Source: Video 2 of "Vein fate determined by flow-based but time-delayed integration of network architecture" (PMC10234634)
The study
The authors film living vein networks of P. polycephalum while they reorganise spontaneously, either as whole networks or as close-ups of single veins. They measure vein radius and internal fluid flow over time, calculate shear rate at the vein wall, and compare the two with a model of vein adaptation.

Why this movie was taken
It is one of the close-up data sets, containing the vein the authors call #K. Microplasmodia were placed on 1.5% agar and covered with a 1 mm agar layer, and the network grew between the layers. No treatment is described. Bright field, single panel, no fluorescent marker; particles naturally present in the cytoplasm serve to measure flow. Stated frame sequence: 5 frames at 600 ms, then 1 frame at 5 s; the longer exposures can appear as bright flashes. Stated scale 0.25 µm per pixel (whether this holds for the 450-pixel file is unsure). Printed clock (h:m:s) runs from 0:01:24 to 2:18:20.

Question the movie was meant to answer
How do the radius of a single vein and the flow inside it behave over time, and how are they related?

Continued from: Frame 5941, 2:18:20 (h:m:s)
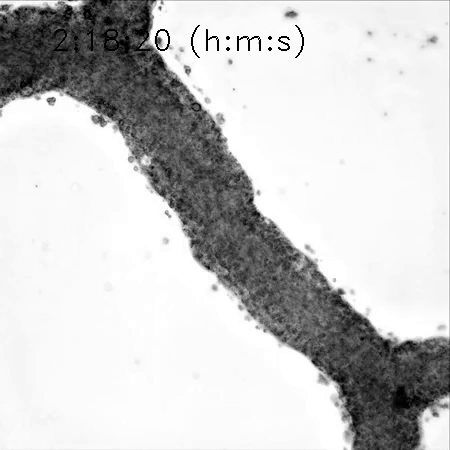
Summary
Physarum is one giant multinucleate cell, and this vein is one of its tubes: gelled, probably actomyosin-rich ectoplasm around fluid endoplasm. From other work, wall contractions driven by circumferential actin pump endoplasm through the network (PMC13635908). Here the vein pumps throughout, through about 120 cycles. The period is about 60 s at first and then wanders between roughly 55 and 80 s. The stroke is largest in the opening minutes, about a third of the upper half's width near 0:10, and about half that or less from about 0:40. Vein and junctions move almost in phase; only the upper arm clearly lags, by 10–15 s near 0:08–0:10. Beneath the pumping, the cycle-averaged width swings slowly: low near 0:11 and 0:36, highest near 1:11, low near 1:37, high near 1:48, low near 1:59 and high again near 2:10. The widest average is nearly 40% above the narrowest. The lower branches largely share these swings, so endoplasm is probably exchanged with parts of the network outside the view. Shoulders and notches at the bend form, fade and return. At 2:18:20 the vein is open and connected, close to its opening average width.

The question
Answered for radius, not for its relation to flow. Radius changes on two timescales: a pumping cycle of about one minute, and slow reversible swings whose successive lows lie about 20 to 60 minutes apart. Maxima and minima rise and fall together in the slow swings, so they are not a sampling effect. The vein neither collapses nor ends with a large net change, unlike another specimen of the study (Video 1), where the veins thin and disappear. Flow speed, direction and shear rate could not be read, because particles could not be matched between the frames I saw. The full-rate recording could supply them by particle velocimetry. If shear changes lead the slow swings in radius by minutes, that would support the study's delayed shear response; swings that follow only the network's filling would point to pressure from elsewhere.

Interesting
1. The bend repeatedly forms shoulders or constrictions (0:27:57, 1:53:11, 2:14:09) that fade and shift. Ectoplasm may contract or buckle locally. The shape change is clear; the cause is a guess. Imaging labelled actin and myosin, alongside local stiffness measurements, would test it.

2. The wall holds cargo for an hour or more and can release it suddenly. A pale, vacuole-like body stays in the inner wall from about 0:55 to 2:18. A clear vacuole with a turning dark body sits in the upper arm's wall from about 0:34, comes free of the margin at 1:36:25 and is gone within some 15 s. Bodies in mid-core vanish between samples. Gel probably holds the first two and endoplasm probably carried the released one off; their identity is a guess. A membrane or vacuole dye, plus photoactivated tracers to measure exchange, would test it.

3. Grains just outside the vein move with its margin, mostly half to nine tenths as far, while distant debris stays put. They may sit in a deformable slime sheath that loads the wall mechanically. The movement is fairly secure; the sheath's role is speculative, and the agar could deform too. Tracking added beads, staining slime and digesting it enzymatically would test it.

